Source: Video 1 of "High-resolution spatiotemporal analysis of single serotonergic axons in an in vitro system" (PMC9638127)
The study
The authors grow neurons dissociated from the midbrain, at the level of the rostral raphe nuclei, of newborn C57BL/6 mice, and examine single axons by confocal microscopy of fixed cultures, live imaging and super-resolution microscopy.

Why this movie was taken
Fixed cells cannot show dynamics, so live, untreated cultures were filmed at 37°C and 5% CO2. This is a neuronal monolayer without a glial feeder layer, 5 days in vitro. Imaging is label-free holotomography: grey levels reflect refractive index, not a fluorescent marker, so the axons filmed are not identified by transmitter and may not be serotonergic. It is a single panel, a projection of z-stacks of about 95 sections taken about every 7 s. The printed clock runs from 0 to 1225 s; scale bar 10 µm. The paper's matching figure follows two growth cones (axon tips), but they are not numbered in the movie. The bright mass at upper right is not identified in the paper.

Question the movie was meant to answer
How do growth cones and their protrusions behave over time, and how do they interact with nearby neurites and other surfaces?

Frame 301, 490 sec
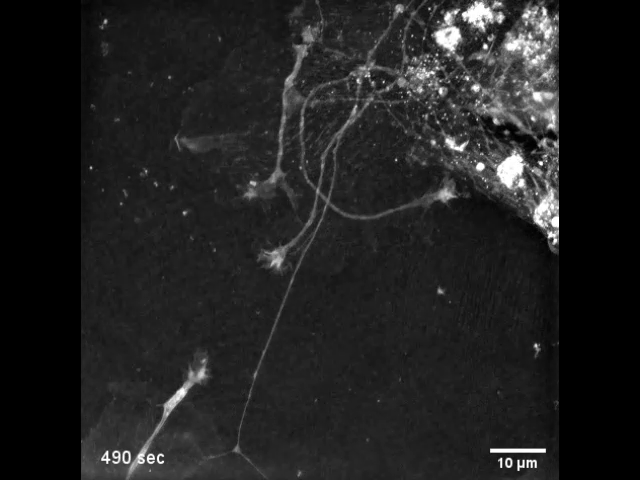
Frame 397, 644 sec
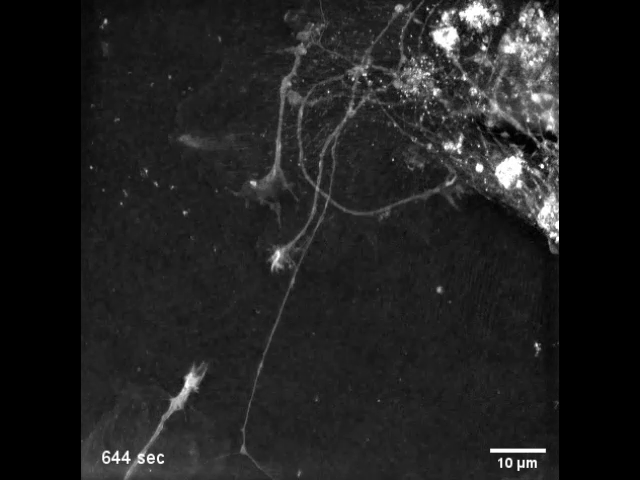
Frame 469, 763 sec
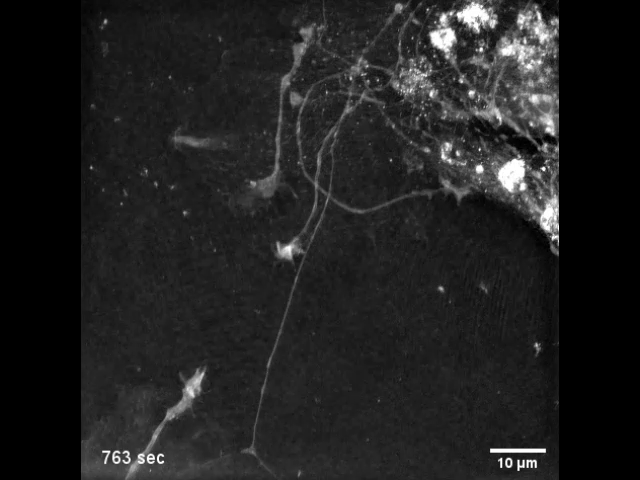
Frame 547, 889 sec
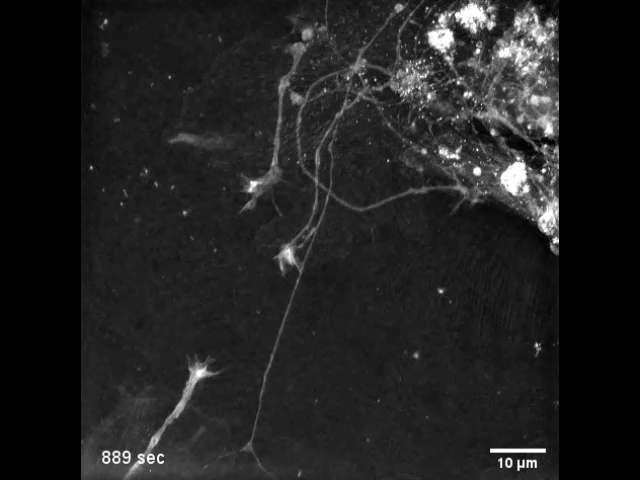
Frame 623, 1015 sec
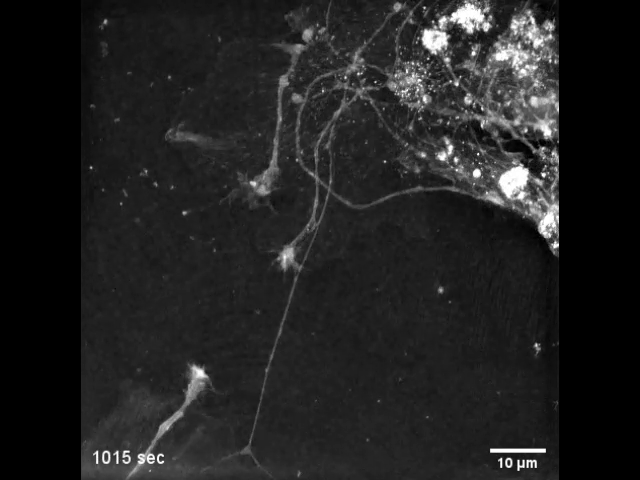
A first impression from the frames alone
A string of very dense material repeatedly curls into a C or hook and uncurls. The string is a loose beaded row early on. It becomes a bright crescent at about 490 s, a C or near ring at 518-590 s, a hook at about 690-770 s, and then alternates between open and hooked forms until 1225 s. Neighbouring round bodies do not change shape in this way, so focus change alone is unlikely. Candidates are a circular dorsal ruffle or phagocytic cup, a tubular organelle being bent by motors, a chain of ingested granules, or a thin process curling on top of the cell. The first strong crescent appears at about the time the growth cone reaches the nearby border. A causal link is only a guess, because looser bending was already visible before contact.

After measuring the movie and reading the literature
A dense hooked body turns inside a cell
In one cell of one movie, a dense hook-shaped body about 4 micrometres long that seemed to curl and uncurl in fact keeps its outline and turns by a net three and a half turns in 20 minutes, mostly in one direction with bursts, pauses and some short reversals.

The first reader saw a dense string that repeatedly curled into a C and uncurled. The object is real, but the motion was misread. Seen at every time point it is a hook, a two-lobed head with a bent arm roughly 4 um long, present from 0 s. It does not open and close; it turns. This rests on one object in one movie. Its depth, identity and drive could not be tested, because only an unlabelled z-projection without any treatment is available.

One template, free to rotate and shift, fits 188 of 188 images (mean correlation 0.916, minimum 0.841), and its mirror image is worse in all 188. The template was built from these same images, which favours it; but area and gyration radius, measured without it being rotated, vary by only 7% and 3%. The row, crescent, C and hook are one shape at different angles, with some overlap of a neighbour granule.

The angle advances a net 1296 degrees counterclockwise on screen, 3.6 turns in 1225 s: 1746 forward and 450 back, so the turning is biased and not strictly one-way. Plateaus are broken by bursts, and all ten steps over 40 degrees go the same way. Sign-flip tests on blocks of steps give p of 0.004 or less.

The controls are imperfect. The surrounding annulus did not turn, though its fit is weak (0.565). A nearly symmetric granule wandered to a net 72 degrees, and a saturated mass gave a net 186, almost all in one jump that I take for a fitting flip. None turned steadily.

What the body is remains an inference. It projects inside the cell and drifts with local granules, so a cargo-filled phagosome or lysosome turned by motors is preferred. Phagosomes in macrophages rotate at up to 0.15 rad/s, dependent on microtubules (PMC9512794); the peak here is about 0.22 rad/s. Nucleus and droplets rotating together have been filmed by holotomography (PMC6922317), more slowly. A body on the cell surface, or a self-moving one, is not excluded.

The growth-cone link is untested. A burst at 64-77 s preceded contact, and 511-630 s, just after the paper's contact time, was slowest; yet the average rate is threefold higher after 511 s. One contact cannot decide.

The paper does not mention the body, though its Figure 6 contains it. The other movies show no comparable cell interior. I score it as a new case of a known kind: organelle-scale rotation, notable for its number of turns. The original 4D stacks would settle its depth; lysosome and microtubule labels with nocodazole would test its identity and drive.

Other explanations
1. Body or debris on the outer cell surface, turned by surface or cortical flow: not excluded (projection only); about 0.2. Minutes-long stable angles argue against free tumbling.
2. Self-moving object (a sweeping process, a cilium-like structure, a contaminating cell): untested; about 0.12. Head and arm change orientation together.
3. True curling (dorsal ruffle, phagocytic cup, bending tubule): about 0.05. Constant area and gyration radius and one template of fixed handedness are against it; slight bending is not excluded.
4. Unrelated granules drifting past each other: about 0.01; the same outline recurs after each turn.
5. Nucleus or cytoplasm rotating and carrying it: about 0.04; the annulus did not turn, though its fit is weak.
6. Imaging artefact (focus, drift, repeated frames, the microscope's rotating illumination): about 0.03. Brightness CV 4%; duplicates removed; no control turned steadily.
7. Growth-cone contact as cause: untested, and timing gives no support. A burst at 64-77 s came well before contact; 511-630 s, just after the paper's contact time, was slowest (0.09 deg/s). Against my reading: mean rate is about threefold higher after 511 s (1.48 versus 0.48 deg/s), and protrusions neared the border before 511 s, so first contact is not sharply dated. One contact decides nothing.

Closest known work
Nearest: PMC9512794 (passages opened): phagosomes holding 1 um two-particle sensors in macrophages rotate actively between runs, up to 0.15 rad/s; lost in nocodazole. Same: burst-like rotation of a micrometre-size cargo. Left as new: an unlabelled native body, in a neuronal culture, with a net 3.6 turns mostly in one sense (I saw no multi-turn one-sense rotation in the passages read).
PMC6922317 (rotation section opened): holotomography of nucleus and lipid droplets rotating together before mitosis in embryonic stem cells, 80-700 degrees in total, 0.2-13 degrees/min, pauses, bursts, almost no reversals; it notes such rotation has been known since the 1950s, also in nerve cells. Same: label-free, directed rotation with pauses. Differs: whole nucleus and surroundings; here one small body, about 63 degrees/min on average.
PMC5638882 (passages opened): gold-nanorod cargo rotation on membranes and at transport pauses; nanometre probes, seconds.
PMC11304332 (passages opened): discontinuous, serially correlated angular steps of endosomes, altered by a dynein inhibitor.

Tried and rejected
A first tracker (brightest point as head, farthest pixel as tip) swapped ends and merged with a neighbour granule; discarded. Erasing the neighbour granule lowered the fit (minimum near 0.7) when the arm passed it, so the final analysis does not erase it; both gave a net of about 1296 degrees. The left round granule's tracker jumped between objects and was not used. The flip in the bright-mass control was not inspected. A last search on intracellular chirality could not be run.

